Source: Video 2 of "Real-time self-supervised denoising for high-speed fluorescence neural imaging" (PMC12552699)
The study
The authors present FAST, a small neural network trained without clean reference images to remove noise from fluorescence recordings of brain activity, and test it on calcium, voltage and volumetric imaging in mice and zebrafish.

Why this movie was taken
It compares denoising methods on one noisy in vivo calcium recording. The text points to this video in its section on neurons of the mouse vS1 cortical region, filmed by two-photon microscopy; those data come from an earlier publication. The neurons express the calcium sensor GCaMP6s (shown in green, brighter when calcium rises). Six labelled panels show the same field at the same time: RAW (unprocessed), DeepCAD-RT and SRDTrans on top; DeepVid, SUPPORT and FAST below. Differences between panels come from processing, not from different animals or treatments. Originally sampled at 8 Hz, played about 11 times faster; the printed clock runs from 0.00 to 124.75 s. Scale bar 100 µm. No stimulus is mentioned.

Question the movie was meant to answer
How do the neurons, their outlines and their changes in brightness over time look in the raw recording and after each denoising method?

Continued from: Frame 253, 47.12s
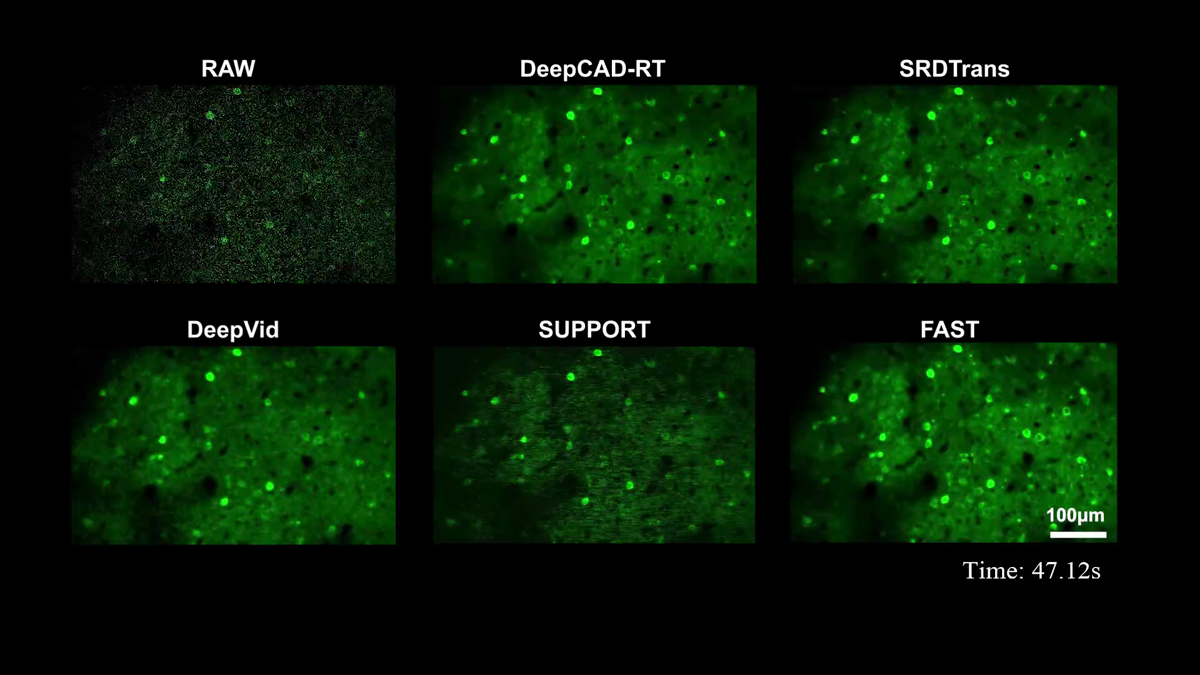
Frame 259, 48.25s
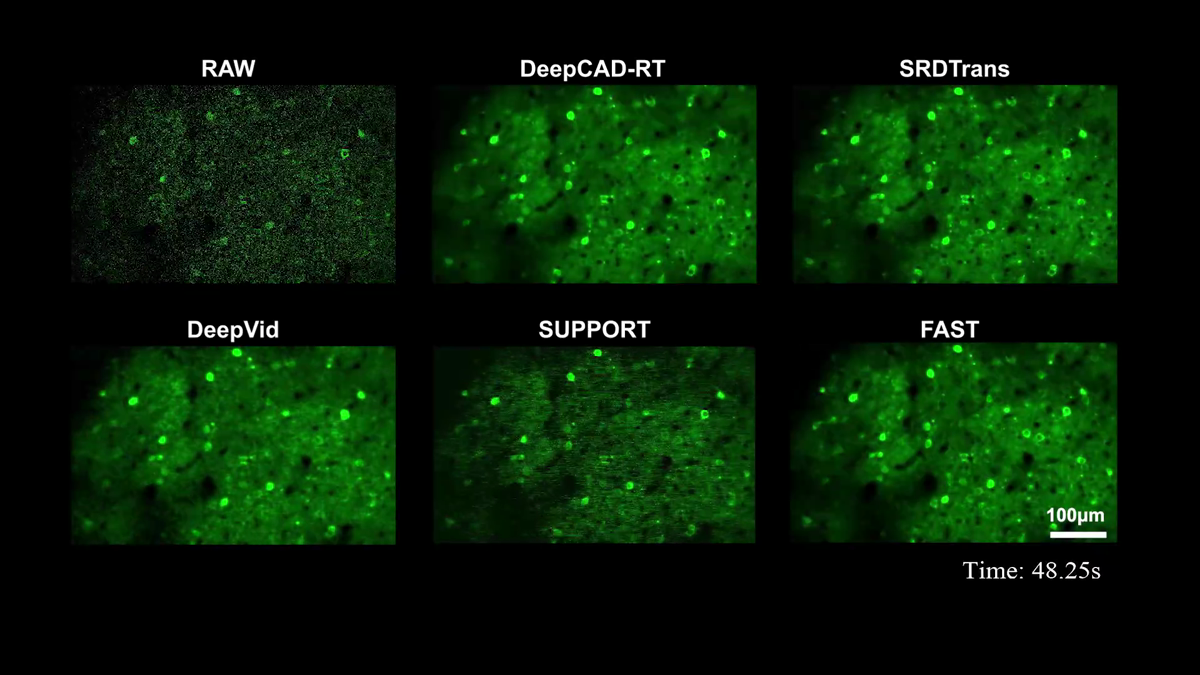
Shared input is probably returning to the right side within about a second, this time recruiting neurons other than the mid-right pair. By 47.9 s the neuropil's GCaMP6s signal climbs again across the right-hand field, and the upper-right neuron and the upper-left neuron have brightened; RAW supports both somata. By 48.25 s, a cell just below the upper-right neuron goes from a faint outline to a bright ring in about 0.4 s in most denoised panels, and its RAW signal roughly triples over about the same time, a rise fast enough to suggest a burst of spikes. Its dark nucleus remains visible, as expected when the sensor stays cytoplasmic. A soma to its left and the irregular mid-field cell also gain calcium, while cells low on the right rise from about 47.5 s.

The mid-right neuron and its neighbour stay dim, so the rising input does not drive every local cell. In RAW the upper-middle and top-edge somata weaken, so their spiking has probably slowed, but denoised panels keep them bright. FAST shows the new ring by 47.1 s, about a second before RAW has any rise there, so onsets in FAST cannot be taken as firing times.

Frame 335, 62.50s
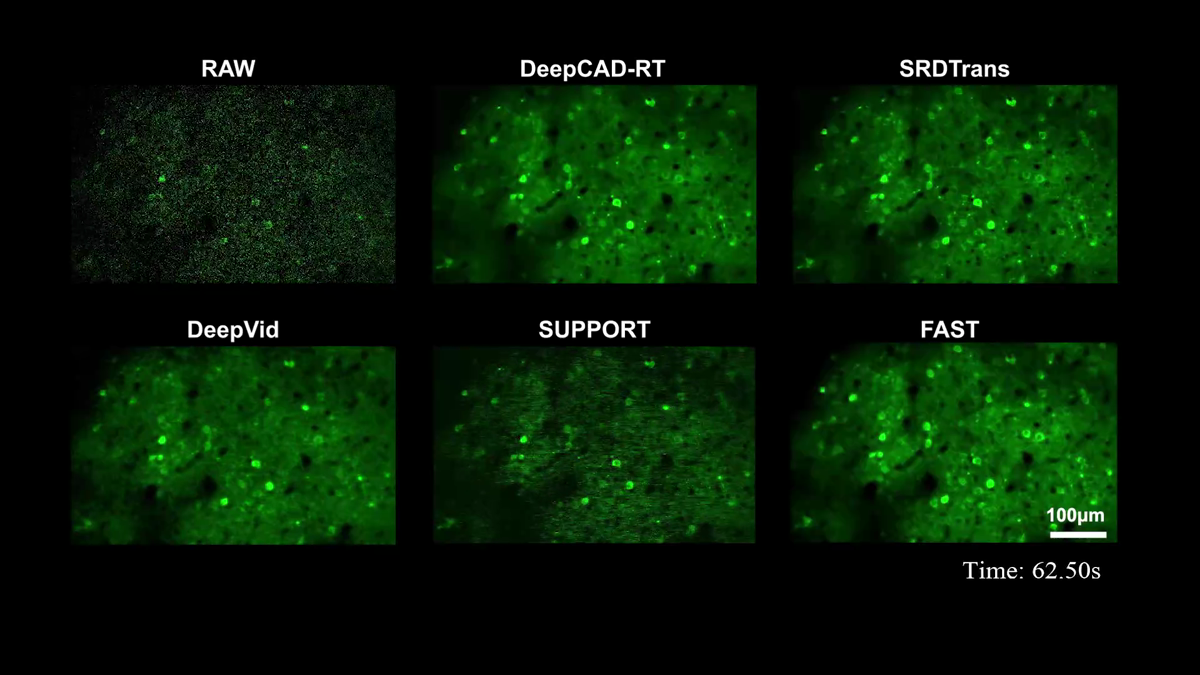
The cortical network passes through a strong shared-input episode, then a later wave, before quietening. The cell just below the upper-right neuron keeps rising to about 49.5 s and then halves in roughly two seconds, as clearance after a burst would give; two cells in the upper-left patch fire at about the same time. By 53.1 s, right-hand neuropil GCaMP6s surges while the mid-right neuron, a lower-middle group and the left-edge neuron with its process brighten, suggesting common input recruited cells that were dim seconds earlier. RAW supports these rises.

By 55.4 s the left-edge neuron and neuropil fade. The mid-right neuron looks bright for longer, but in RAW it is already sinking, so slow decay explains part of this. One of two adjacent upper-right cells fires afresh, peaking near 56 s, and the upper-middle and top-edge somata hold on until about 57 s.

Near 60–61 s, many right-hand and lower-middle cells appear as rings over brighter neuropil, the mid-left cell refires after a dip, and a mid-field soma rises within about a second, probably a burst. By 62.5 s most of this activity has gone, including the upper-left and upper-right signals; in RAW the mid-field soma, another toward the right and the mid-left cell still stand out. FAST keeps the mid-right rings clearer.

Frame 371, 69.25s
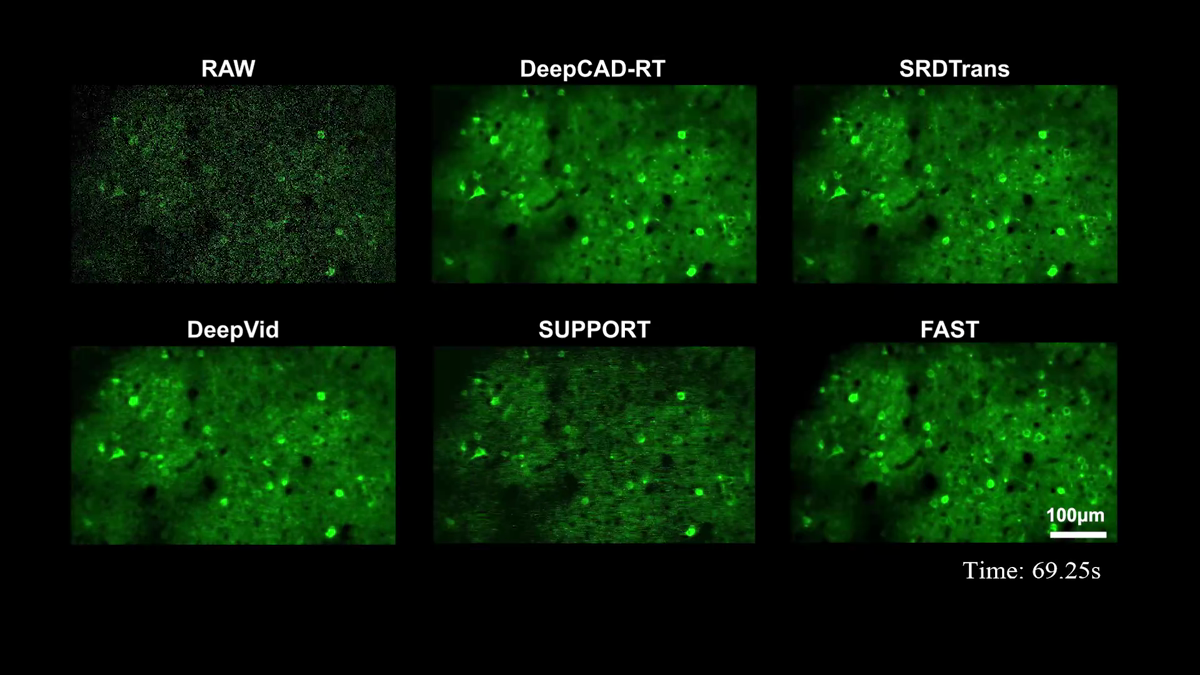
The cortex falls nearly quiet, then a new shared-input episode builds within about two seconds. From 62.5 to 65.9 s, GCaMP6s signal drains from the upper-field neuropil and many somata, leaving neuropil more than 20% below its usual level. The mid-field soma and the mid-left cell also fade, as expected if spiking stops and calcium is cleared. Near 66 s hardly any soma in RAW is well above its own resting level.

Firing restarts in single neurons: one low on the right rises in RAW from about 66 s and is strong by 67.0 s, and a triangular neuron on the left with a tapered process, probably a dendrite, follows by 68.1 s, while the upper-left neuropil is still dim. This is not the left-edge neuron seen earlier, which stays dark. By 69.25 s that neuropil has surged, along with the right-hand neuropil, and the upper-left and upper-right neurons have joined. A soma at the lower right turns from ring to nearly filled in about a second, probably as rising cytoplasmic calcium swamps the dark nucleus. Common input could recruit the cells at different thresholds.

RAW supports these main somata. DeepVid shows several of them, including the upper-right cell, about half a second before RAW, and FAST mutes the triangular cell's burst.

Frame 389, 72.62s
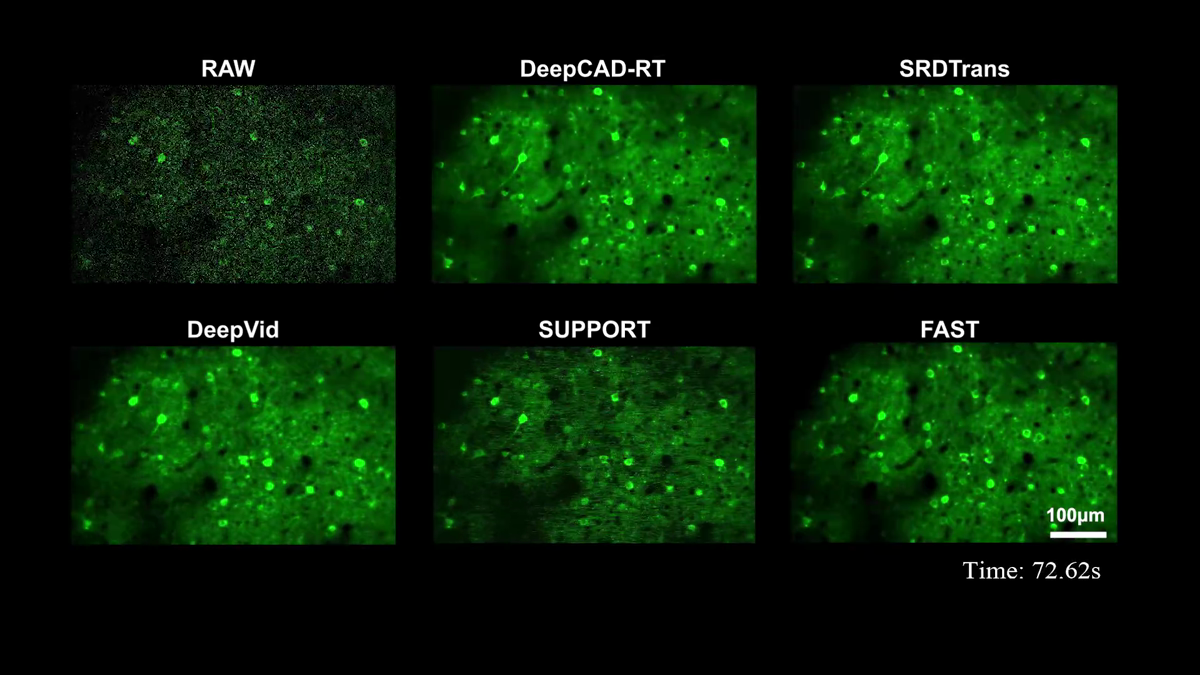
The cortical network stays active while a different ensemble of neurons takes over. A neuron in the upper-left patch, barely distinct at 69.6 s, is bright by 70.4 s and stronger by 71.1 s. A process tens of micrometres long brightens with it, probably a dendrite lying in the imaging plane. Back-propagating spikes opening dendritic calcium channels could explain the joint rise, though local synaptic input may contribute, and 8 Hz sampling cannot settle which end led. By 72.6 s the process weakens while the soma stays bright, perhaps because a thin process, with more membrane per volume, clears calcium faster.

By 71–72.6 s, GCaMP6s signal also rises in an upper-middle neuron to the right of the one active earlier, in the top-edge soma, in mid-field somata including the irregular cell, and in two right-edge somata, as the triangular left-hand neuron, upper-right and lower-right neurons fade. Upper-left neuropil holds about 20% above its usual level from 69.7 to 72 s and then starts to fall, while right-hand neuropil dips near 71 s and climbs afterwards. Shared input probably shifts from one territory to the other.

RAW supports the main new somata and, faintly, the long process, which is much fainter in FAST.

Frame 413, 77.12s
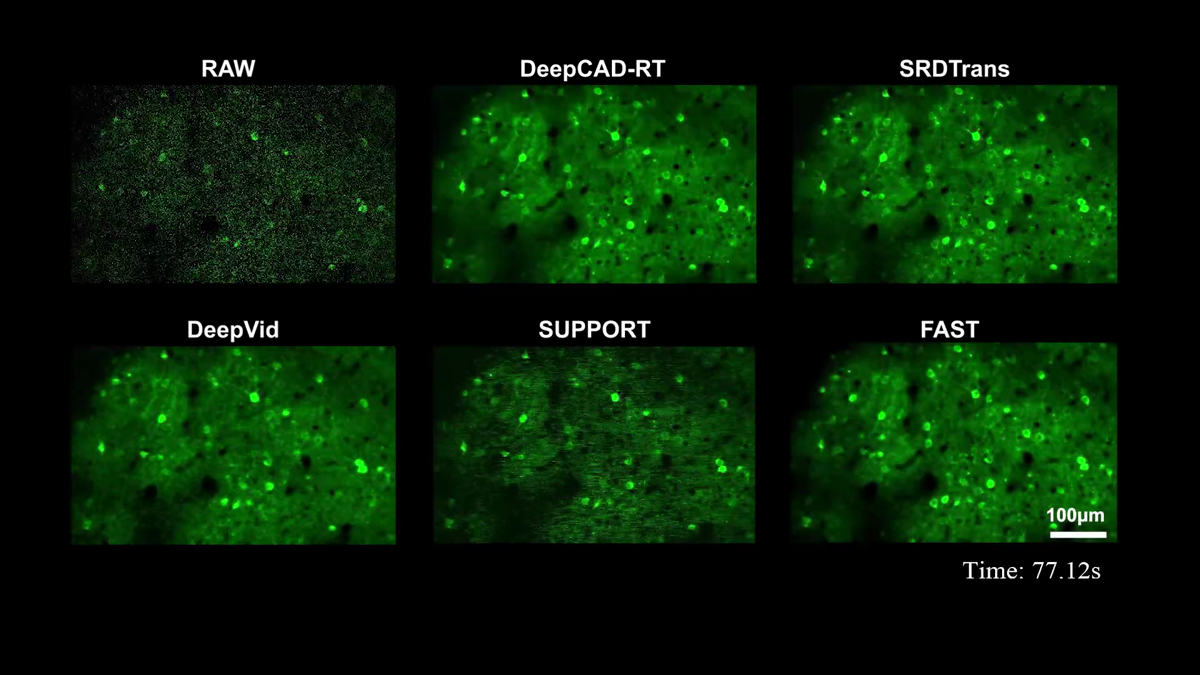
The ensemble turns over again as a right-hand shared-input episode crests and winds down. Right-hand neuropil peaks near 73.5 s and loses GCaMP6s signal to 77.1 s. During the crest the mid-right neuron and a lower-middle soma fire briefly, each back near baseline within about four seconds, and the upper-left and top-edge somata then fade at different times, consistent with waning input and calcium clearance.

The neuron with the long process stays bright after that process fades: in RAW the process is lost in the background by about 76.8 s while the soma keeps roughly two-thirds of its rise. Its soma probably continues firing, with fast dendritic clearance or less dendritic input explaining the mismatch.

The upper-middle neuron that rose near 72 s dims around 75 s, then brightens strongly by 76.4 s with short processes around its soma. That second rise implies a fresh burst, and the processes are probably proximal dendrites filling with calcium. A small neuron near the left edge, below the one active earlier, recovers from about 75.6 s. A lower neighbour joins the right-edge cell by 76.4 s, forming what looks like a bright pair, although in RAW the upper cell is dimming as the lower one rises.

RAW supports these three rises but not the fine processes. Since they occur as right-hand neuropil falls, they may reflect more local or cell-specific drive.

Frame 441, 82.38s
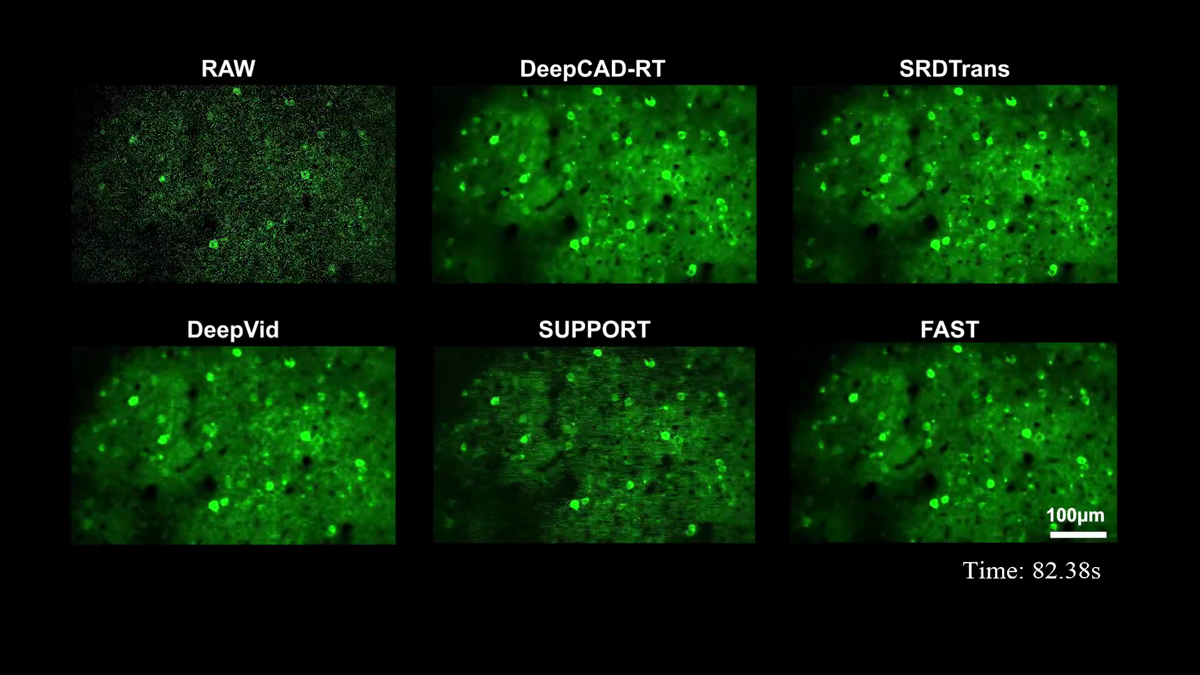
Firing passes first to a compact lower-middle group, then to scattered neurons, as right-hand shared input returns in two pulses. One cell in the row below the large dark vessel already leads, peaking in RAW near 78 s; the vessel-side soma follows within about a second, and by 79.75 s GCaMP6s is up in ring-shaped cells above them, and a companion has joined the upper-middle neuron. Such clustering suggests shared local input, but direct coupling between the cells cannot be shown. Right-hand neuropil recovers to a first, modest peak near 80.2 s, when the irregular mid-field cell and the top-edge soma also fire, and dips by 81.5 s. Most of the new rings fade by 82.4 s while the vessel-side soma dips and recovers, so it probably fires more than once.

The neuron with the long process has faded by 78.6 s, as expected once its firing stops; a soma just below it later becomes bright. Upper-right and lower-right cells join by 81.6 s. Within the next 0.75 s the mid-right and upper-left neurons brighten and right-hand neuropil surges a second time, while the upper-middle neuron and right-edge pair lose calcium.

RAW supports the main somata. FAST mutes both neuropil pulses, and shows the vessel-side soma strongly but about a second early.

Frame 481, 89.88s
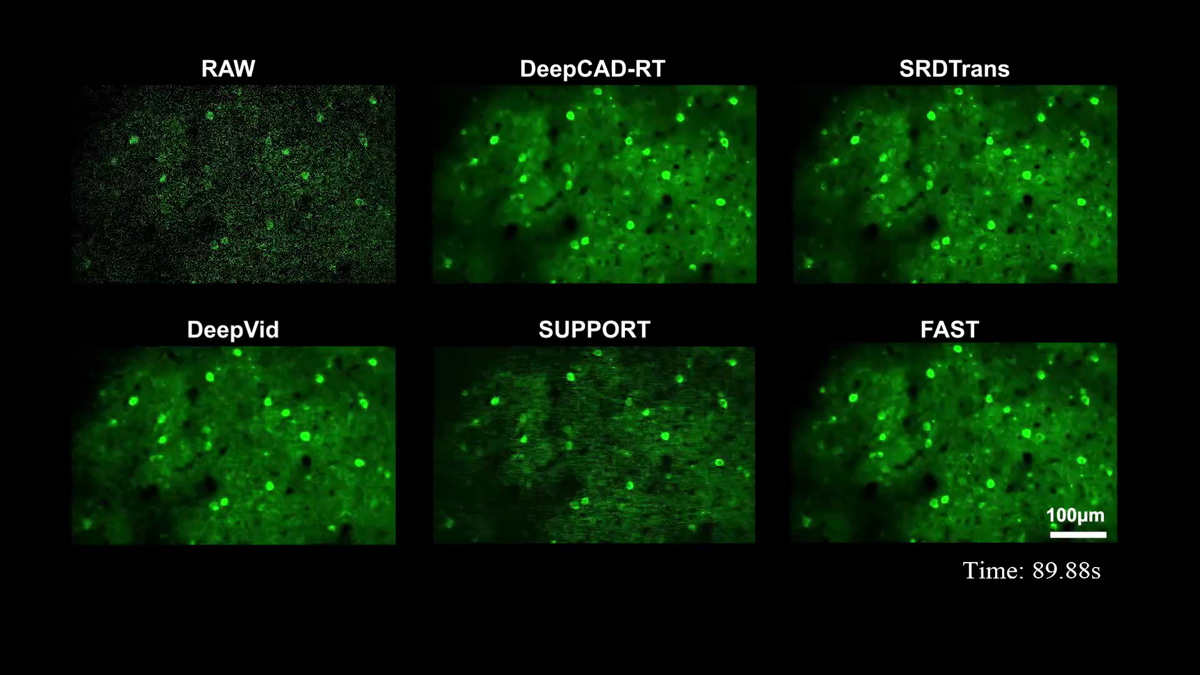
The shared-input episode ebbs, rallies briefly and then fades, as firing moves from short-lived bursts to a new upper-right group. By 83.9 s the irregular mid-field cell and a small soma low on the right, with a short process, brighten in GCaMP6s. The irregular cell falls to a faint outline between 84.6 and 86.1 s, about the pace expected from calcium clearance and sensor decay after a burst ends. The vessel-side soma also weakens, so its sustained firing has probably stopped.

Right-hand neuropil dims by 86.1 s, rises again around the mid-right neuron at 87.6 s, then declines. The left-edge neuron and its process peak during this rally, perhaps through the same input, and fade soon after.

By 89.9 s several upper-right and right-edge somata, all supported by RAW, are bright over falling neuropil. They probably fire in a sparse group that needs little widespread local activity. The mid-right and upper-middle somata remain bright, suggesting renewed spiking.

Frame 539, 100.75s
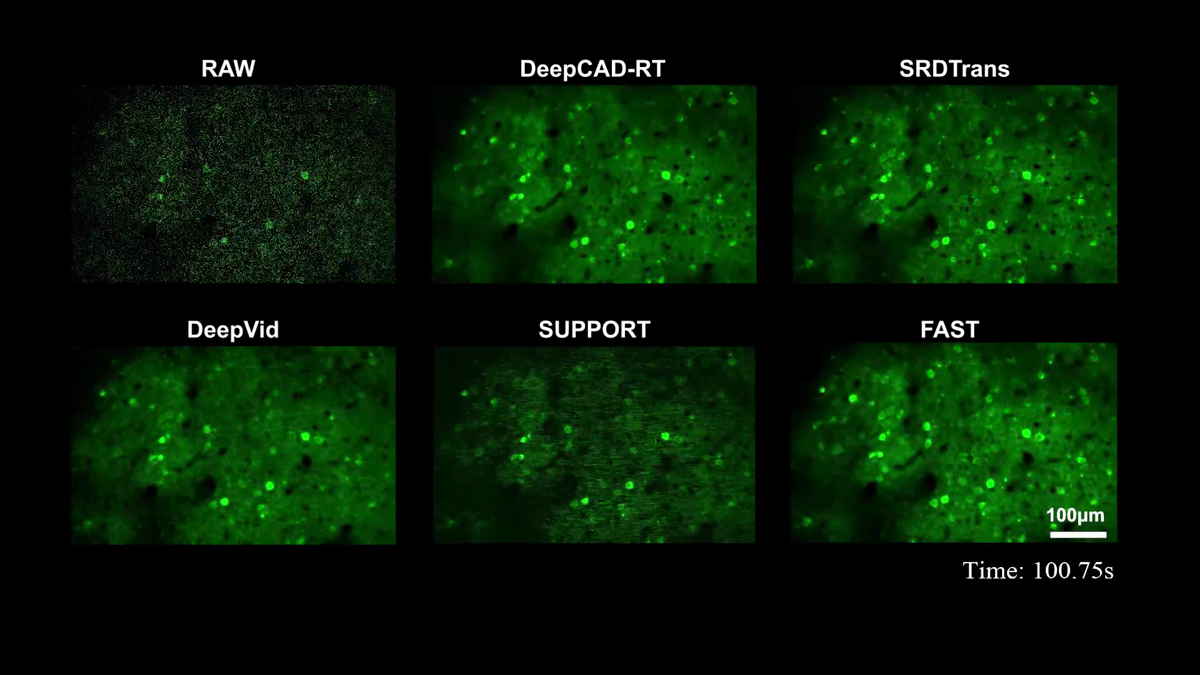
A shared-input episode sweeps the cortex and then collapses, leaving a small group of neurons active. By 91.75 s GCaMP6s rises in the upper-left and right-hand neuropil and in an adjacent pair of upper-left-patch somata, which fade to rings by 97.4 s. Firing also spreads to single cells: RAW shows the right-edge soma strong from about 93 to 97 s, and the vessel-side soma peaking near 95.1 s. A close mid-left pair rises at about the same time and stays bright.

Between 98.9 and 100.75 s neuropil dims broadly, to about 20% below its usual level on the right, while the upper-left, upper-middle, upper-right and right-edge somata sink to faint rings; the upper-middle cell had been declining in RAW for several seconds. So many cells dimming together suggests that common drive ended, with calcium clearance setting the pace. The mid-left cells, a lower-middle soma and the vessel-side soma's companion persist in RAW, probably through continued spiking. The mid-right neuron is still bright but falling there, so residual calcium may explain more of its signal. FAST keeps the upper-left neuron bright and thus understates this quietening.

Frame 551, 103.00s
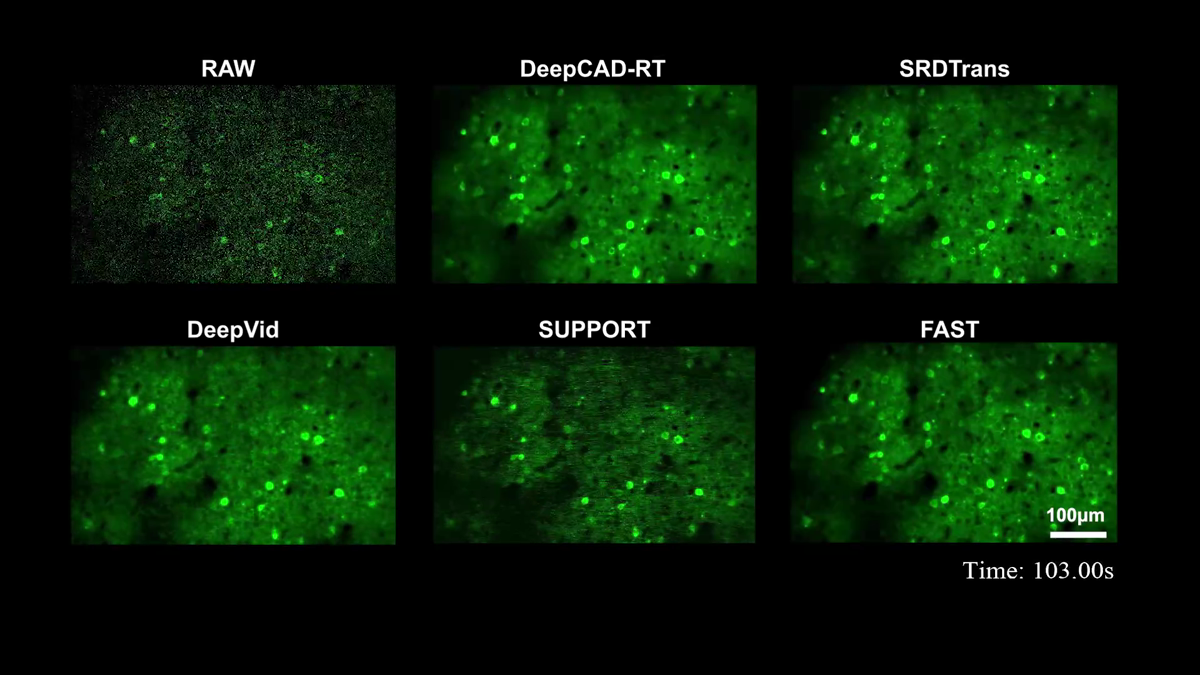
A new shared-input episode starts on the right side within about two seconds of the collapse, drawing in neurons that had been quiet. Calcium sinks slightly further at 101.1 s; right-hand neuropil GCaMP6s then climbs, most clearly from 102.2 to 103.0 s. A lower-right soma leads: dark at 101.9 s, it is bright by 102.3 s in most denoised panels, and its RAW signal triples between about 101.5 and 102.7 s, fast enough to suggest a burst of spikes. The mid-right neuron's neighbour brightens at about the same time, as do a bottom-edge soma and, weakly in RAW, a lower-middle cell with short processes.

The upper-left neuron follows rather than leads: RAW shows it rising from about 102.3 s, and by 103.0 s it is bright with short processes, probably dendrites. Its onset therefore falls within the right-hand surge, and the same common input could drive it. The upper mid-left soma fades in RAW, probably as spiking stops.

RAW supports the main risers. FAST shows the upper-left neuron bright throughout, hiding its onset, and mutes the bottom-edge cell.

